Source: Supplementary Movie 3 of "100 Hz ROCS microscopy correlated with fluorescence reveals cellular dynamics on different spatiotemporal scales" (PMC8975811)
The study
The authors develop Rotating Coherent Scattering (ROCS) microscopy, a label-free method. A laser beam striking the sample obliquely is rotated through 360° in 10 ms, and the backscattered light from all directions is summed into one image (about 160 nm resolution, up to 100 images per second). They test it on several kinds of living cell.

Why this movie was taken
It is an example of the method's contrast and speed on living immune cells. It shows a group of seven myeloid cells freshly isolated from mouse bone marrow (the paper speaks of neutrophils), with no stimulus given. There is no fluorescent marker: the black-orange-white false colour shows scattered light intensity, brighter meaning stronger scattering. The paper says the multilobed nuclei can be seen in such images, but nothing is labelled in the frames. Illumination is described as total internal reflection, which favours the part of the cell near the coverslip. Single panel. Recorded at 100 Hz; the printed clock runs from 0.00 to 15.92 s over 200 frames, about 0.08 s per frame, so the file seems to be subsampled or averaged (which is not stated). Scale bar 5 µm.

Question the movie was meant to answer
What can be seen inside and at the edges of unstimulated living myeloid cells, and what, if anything, changes over seconds?

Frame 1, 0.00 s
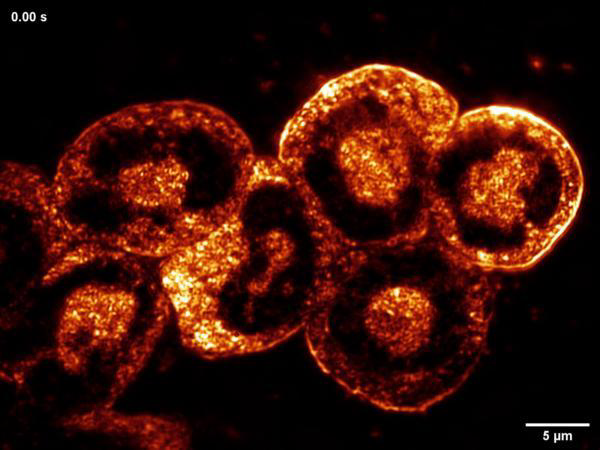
These are myeloid cells from mouse bone marrow, probably neutrophils at or near maturity. Such cells carry a cytoplasm packed with granules of proteases and antimicrobial proteins, a folded nucleus that helps them squeeze through tissue, and a contractile actin cortex under the membrane. On stimulation, neutrophils normally polarise, crawl, engulf microbes and release granule contents. Nothing has been added here, so the movie asks how much the granules, nucleus and cell edge move at rest over 16 s.

The cells are closely packed and mostly rounded, with smooth, thin rims and no obvious ruffles or pseudopods, as expected without a stimulus. Inside most of them, a weakly scattering ring or chain of lobes surrounds a granular centre. I read the dark ring as the nucleus, since mouse neutrophils and their late precursors often have ring-shaped nuclei, and the centre as organelle-rich cytoplasm filling the hole. The reverse, a bright nucleus in a clear zone, cannot be excluded without a DNA marker. The central cell differs: its densest granular cytoplasm lies to one side and the dark region to the other, possibly early polarity or just squeezing by neighbours. The bright specks probably include single granules, but interference between close scatterers can also make speckle. One frame says nothing about motion.

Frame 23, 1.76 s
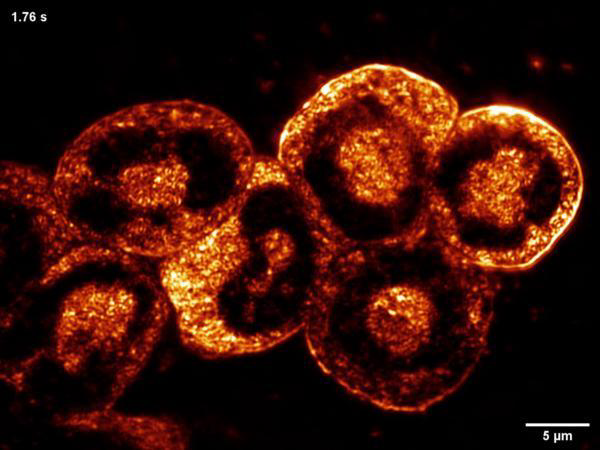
The cells hold their shape while the contents of their cytoplasm keep shifting. The fine granular pattern changes by degrees: over 0.3 s most granular regions lose between a tenth and two fifths of it, fastest in the central cell's dense cytoplasm, and the rest is still recognisable. The changes share no direction, so I see no streaming or directed transport. Granules and other vesicles are probably jostling over fractions of a micrometre, driven by heat and perhaps by motor and actomyosin activity. Neighbouring scatterers interfere, so a changing speckle reports local activity without resolving single vesicles (PMC4964612).

Outer bands and centres show no consistent difference in pace, so the flicker does not tell which zone is cytoplasm. The dark lobes keep their outlines. Neutrophil nuclei are known to be unusually deformable (PMC6288403), so this suggests that little force acts on them.

The clear free rims neither advance nor ruffle. A mouse marrow neutrophil crawling at 0.08–0.15 µm/s (PMC3115979) would cover only 0.15–0.3 µm in this time, so slow movement is not yet excluded. A dim granular strip beyond the edge of the group may already reach slightly farther out. The central cell's lopsidedness is unchanged.

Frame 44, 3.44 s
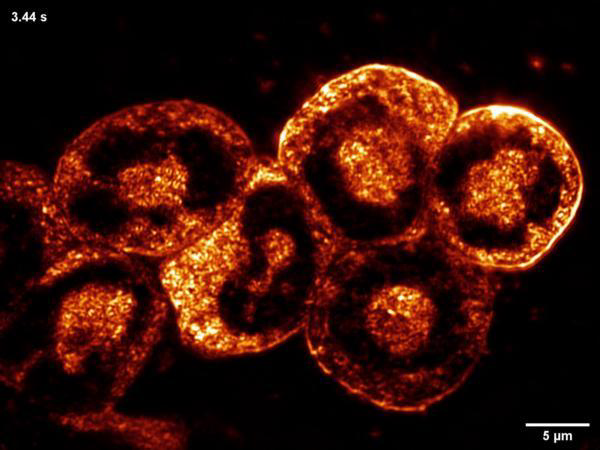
Most of the cells stay at rest, but the cell with the large granular centre, at the edge of the group, has begun to draw away from the central cell. Where their flanks touched at the start, a dark gap up to about 0.5 µm wide now separates them. The central cell's margin has not moved, while the edge cell's outer band beside the elongated cell has shifted about 0.25 µm outward. The edge cell may be retracting or crawling away, or it may be pulled passively.

Not every scatterer wanders. In the centre of the elongated cell, next to the central cell's granule-rich side, one bright speck stays within roughly 0.1 µm for the whole 1.7 s, while grains around it change. It could be a large granule or organelle caged by crowded neighbours or cytoskeleton, perhaps anchored near the centrosome; a fixed interference spot is also possible.

In the same cell, granular material runs through a gap between the dark lobes, and a narrow spike at the centre's margin brightens within about half a second near 2.8 s, as if granules entered a cleft. This continuity favours lobes of nucleus around cytoplasm, though without a DNA marker it is not proof.

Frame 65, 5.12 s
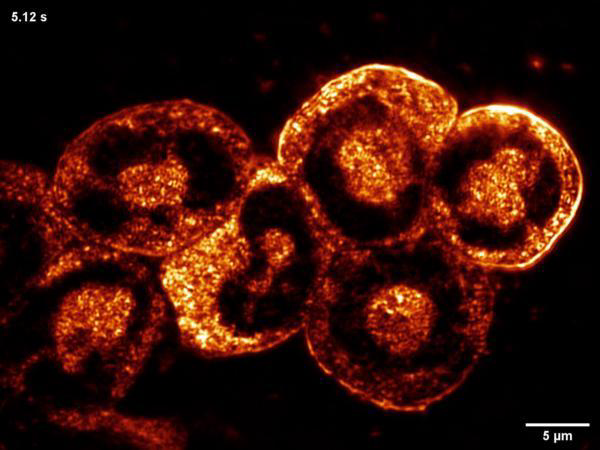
The edge cell keeps drawing away while its neighbours stay put. The gap to the central cell has grown to about 0.7 µm, and the edge cell's granular centre has moved a little over 0.1 µm the same way, so the whole cell is shifting and not just one thin margin. Its flank has receded at roughly 0.1 µm/s lately, within the range of crawling mouse neutrophils (0.08–0.15 µm/s, PMC3115979). The clear free rims of the other cells have not moved that fast, and none has pushed out a pseudopod.

Inside, granules still rearrange but stay in their compartments. The central cell's dense granular cytoplasm has not spread out or drained away, and the curved granular strip between its dark lobes keeps its course. This fits crowded granules rattling locally, probably in a cytoskeletal mesh and around the nucleus. Some may also diffuse farther, which these unlabelled grains cannot show.

The persistent speck in the elongated cell dims by 5.12 s without having moved more than about 0.1 µm. The scatterer may have shifted in depth, or its interference with neighbours may have changed; escape sideways from a cage is less likely.

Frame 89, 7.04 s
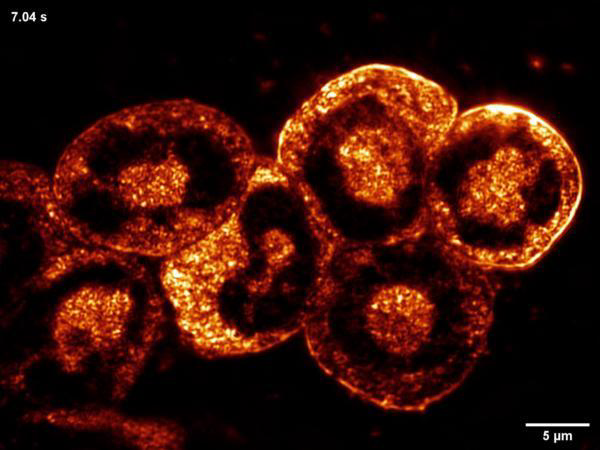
The edge cell continues to leave the group: the gap to the central cell is now about 0.9 µm, and the thread of cytoplasm that joined its flank to the dim granular strip beyond it can no longer be seen. The strip, whose owner is unclear, reaches about 1.5–2 µm farther outward than at 5.12 s, on the side toward which the edge cell is moving, and it has become narrower and crisper. At 0.7–1 µm/s this is several times neutrophil crawling. A membrane or thin cytoplasmic sheet settling into the shallow illuminated layer could travel that fast, and so could a thin protrusion.

Elsewhere the granules rattle as before. In the elongated cell, a patch 1–2 µm wide in the outer cytoplasm stays put for the whole 1.9 s while its fine grains change. A local crowd of granules or other organelles thus outlasts the arrangement of its members, consistent with cytoskeletal confinement. The dark lobes and the contacts among the other cells hold.

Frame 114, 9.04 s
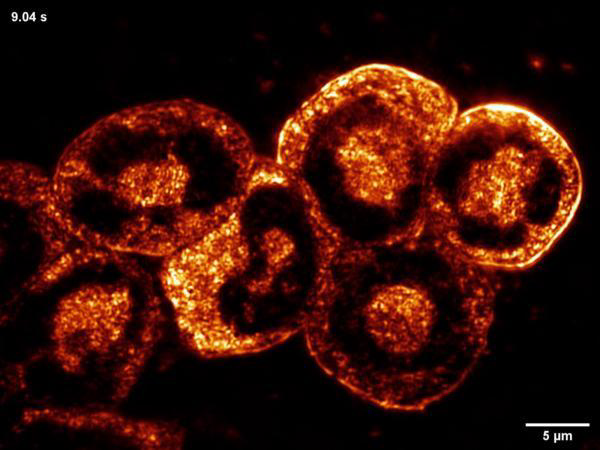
The edge cell goes on shifting outward and its separation from the central cell reaches about 1 µm. Its granular centre has now moved almost 0.3 µm and its outer band beside the elongated cell about 0.6 µm, so the cell is deforming as well as moving. The dim granular strip also keeps lengthening, but only by about 0.8 µm in 2 s, roughly half its earlier pace. Slower, continued extension fits a spreading or settling sheet; the strip may be the edge cell's own outer cytoplasm or belong to a cell beyond. The clear free rims of the other cells have still not advanced, when typical crawling would by now have carried them 0.7–1.4 µm.

The granules keep rattling, but even fine borders last. In the elongated cell, a narrow spike of granular material, roughly 1 µm long, projects from the centre into the dark region and holds its place for the full 2 s while nearby grains change. It is probably cytoplasm filling a cleft between nuclear lobes. I see no granule release or change of polarity.

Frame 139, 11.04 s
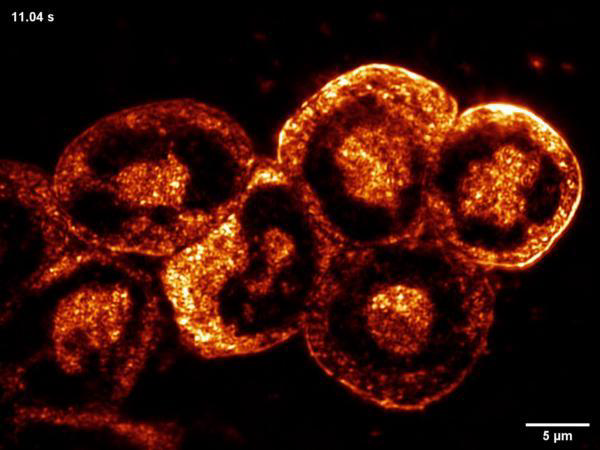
The edge cell's retreat slows, with the gap to the central cell at about 1.1 µm, and the dim strip beyond it gains no more than about half a micrometre. The other cells keep their rims, contacts and dark lobes.

Inside the granular cytoplasm, some features hold for seconds. In the central cell's dense granular region, a weakly scattering hole about 0.4 µm wide keeps its place throughout these 2 s, dimming and clearing as grains flicker around it. It may be a vesicle or vacuole that excludes granules; a standing interference minimum is also possible. In the elongated cell's centre, a bright speck stands out near one edge for the last 0.6 s or so, again consistent with brief caging, and granules thicken at the base of the spike beside it.

In the cell with the compact round centre, scattering on the side facing its neighbours becomes stronger within about half a second, near 9.6 s, and stays so, while the centre's outline holds. Organelles have probably regrouped or shifted in depth within the enclosed cytoplasm; nothing suggests they crossed the dark ring.

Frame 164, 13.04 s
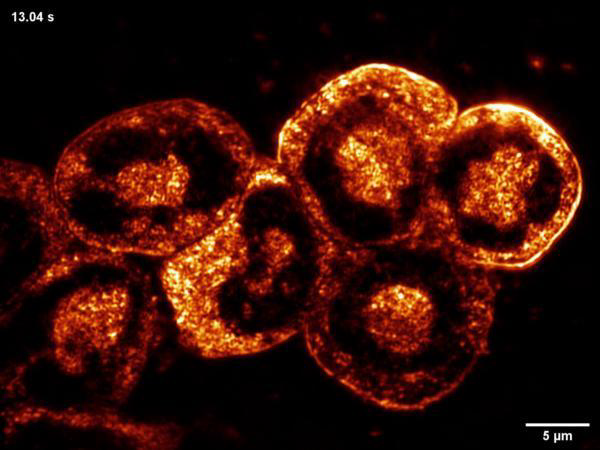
The edge cell remains separated, with a gap of about 1.2 µm, and its granular centre has shifted about 0.4 µm in all. A crisp dark hole about 0.6 µm wide now stands in the lower part of that centre, where there had been only a dim patch. It could be a vacuole coming into the illuminated layer, or granules clearing from around one. The dim strip gains about another micrometre and reaches the limit of the imaged field. It now arches around the edge cell's dark region, much as an outer cytoplasmic band would, though its owner remains uncertain.

In the compact round centre, the stronger scattering on the side facing the neighbours persists. Its organelles therefore seem to have settled into a lasting arrangement within an enclosed pool of cytoplasm. In the elongated cell, the bright spot near the centre's edge stays within a few tenths of a micrometre for the whole 2 s, though its shape and brightness vary. It may be a small cluster held by crowding or cytoskeleton, rather than one granule.

A dark gap about 1 µm wide in that cell's outer granular band also keeps its place. It could be a nuclear lobe tip or a vacuole. No clear free rim advances.

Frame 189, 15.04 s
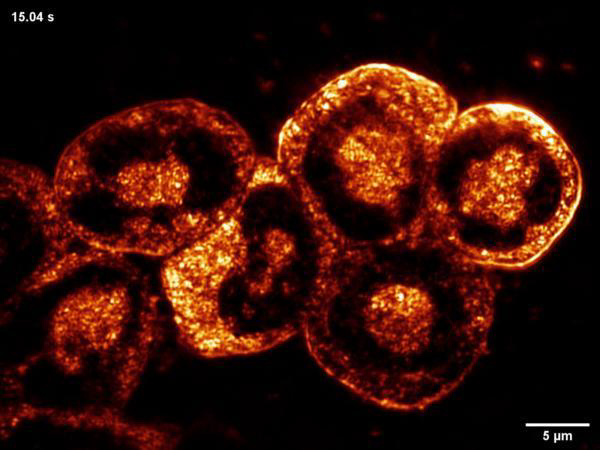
The edge cell now nearly holds its new position, with the gap to the central cell steady at about 1.3 µm. The other cells have still not advanced a clear free rim, although 15 s of typical crawling would cover 1.2–2.3 µm. The cell with the compact round centre has instead drawn in its free rim by about 0.1–0.2 µm, through slight contraction or a change in height.

Granular cytoplasm still fluctuates within the same dark borders. In the elongated cell, the bright cluster at the centre's edge spreads over about 0.7 µm until about 13.7 s, then narrows to one compact speck that remains bright. That fits a loose group shrinking around one confined scatterer, though a shift in depth would look alike. The dark gap in its outer band persists. In the central cell, the small hole in the dense cytoplasm fades after about 13.5 s, as if granules closed over it or it left the illuminated layer.

The compact round centre keeps its stronger scattering on the side facing the neighbours. At the central cell's narrow end, a thin granular arch gives way to a fuller wedge. Granules probably redistributed locally there, without the cell extending.

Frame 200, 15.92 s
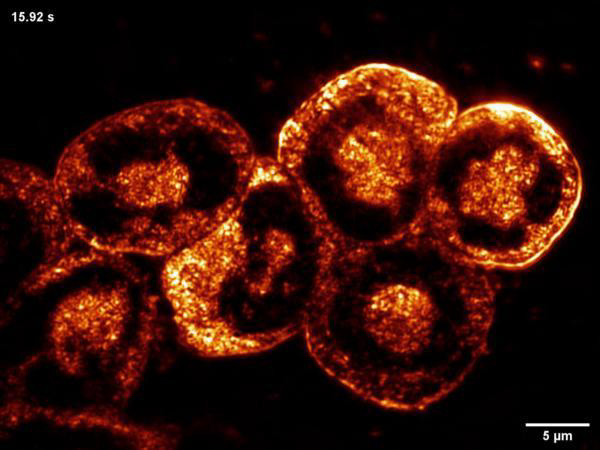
The group ends with one changed contact: the edge cell now stands about 1.3 µm clear of the central cell it touched at the start, with its granular centre moved almost 0.5 µm outward. The other cells stay in place, with no clear free rim advanced after almost 16 s and their dark lobes and contacts preserved.

Their granular cytoplasm is still changing. In the elongated cell's outer band, a bright group of organelles facing the central cell fades over about half a second. At its rim, where it meets its neighbours, a bright spot appears at about 15.5 s and stays to the end. They are too far apart to be one cluster moving; more likely organelles shifted locally or in depth, and membrane contact could also brighten the rim. The spike at that cell's centre persists, as a nuclear cleft would.

The compact round centre has kept its stronger scattering toward the neighbours for more than 6 s, long beside the grain flicker. Together this fits granules held in a crowded, still active cytoplasm around a nucleus that is not being deformed. Without ATP depletion or a tracked granule, thermal and motor-driven motion cannot be separated.

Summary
Most of these myeloid cells keep a stable architecture around restless contents, while one cell slowly leaves the group. An actin cortex probably holds the rounded rims, and a weakly scattering ring or chain of lobes, probably the nucleus, divides granular cytoplasm into an outer band and a centre. The fine granular pattern changes by degrees, losing about a tenth to two fifths in 0.3 s and about half over one to several seconds in most regions, without net flow. Some specks, gaps and groups last for seconds. This suggests crowded granules and vesicles caged by cytoskeleton and nucleus. The central cell stayed lopsided from 0.00 to 15.92 s.

The exception is the edge cell with the large granular centre. It touches the central cell at 0.00 s and stands about 1.3 µm clear of it by 13–16 s; the gap opens fastest in the first 7 s. Its centre moves almost 0.5 µm outward, while its neighbours and the debris on the coverslip stay nearly fixed.

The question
The movie answers it partly. It clearly shows smooth rims, contacts, granular cytoplasm and dark nucleus-like lobes (0.00 s), and most of this layout survives to 15.92 s. Three kinds of change appear: grain flicker within a second; slower regrouping, such as the compact round centre's stronger scattering toward its neighbours from about 9.6 s; and the edge cell's separation. I see no ruffling or granule release, and no clear free rim advances; the compact-centred cell's rim draws in slightly.

Without a DNA marker, the lobes are only probably nuclei. Interference prevents most grains from being followed as single granules, so thermal and motor-driven motion remain unseparated. At 0.08 s per frame, the faster motion recorded at 100 Hz is not resolved here.

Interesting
1. The edge cell's flank recedes at roughly 0.1 µm/s early on, within the range for crawling mouse marrow neutrophils (0.08–0.15 µm/s, PMC3115979). A dim strip beyond it lengthens by more than 4 µm in about 13 s, to the limit of the field, on the side toward which the cell moves. The cell may be spreading or starting to crawl, or may be pulled or settling; the strip could belong to another cell. Confidence: high for the separation, low for its cause. Longer, wider recordings with a membrane dye and actin inhibition would test this.

2. Several dark zones look like nearly closed rings, whereas the central cell's is more lobed and off-centre. Mouse neutrophils frequently have ring-shaped nuclei (PMC1310526). The group may mix maturation stages or cell types, or nuclei may be cut at different heights. Confidence: moderate for the shapes, low for maturity. A DNA dye, three-dimensional imaging and maturation markers such as Ly6G and CXCR2 would test this.

3. The elongated cell's narrow spike brightens abruptly near 2.8 s and its base is strongest at about 9.5–12.5 s. Organelles may enter a nuclear cleft, or the cleft may deepen; neutrophil nuclei are unusually deformable (PMC6288403). Confidence: moderate for the change, low for its cause. DNA and nuclear-envelope labels imaged alongside ROCS would distinguish these.

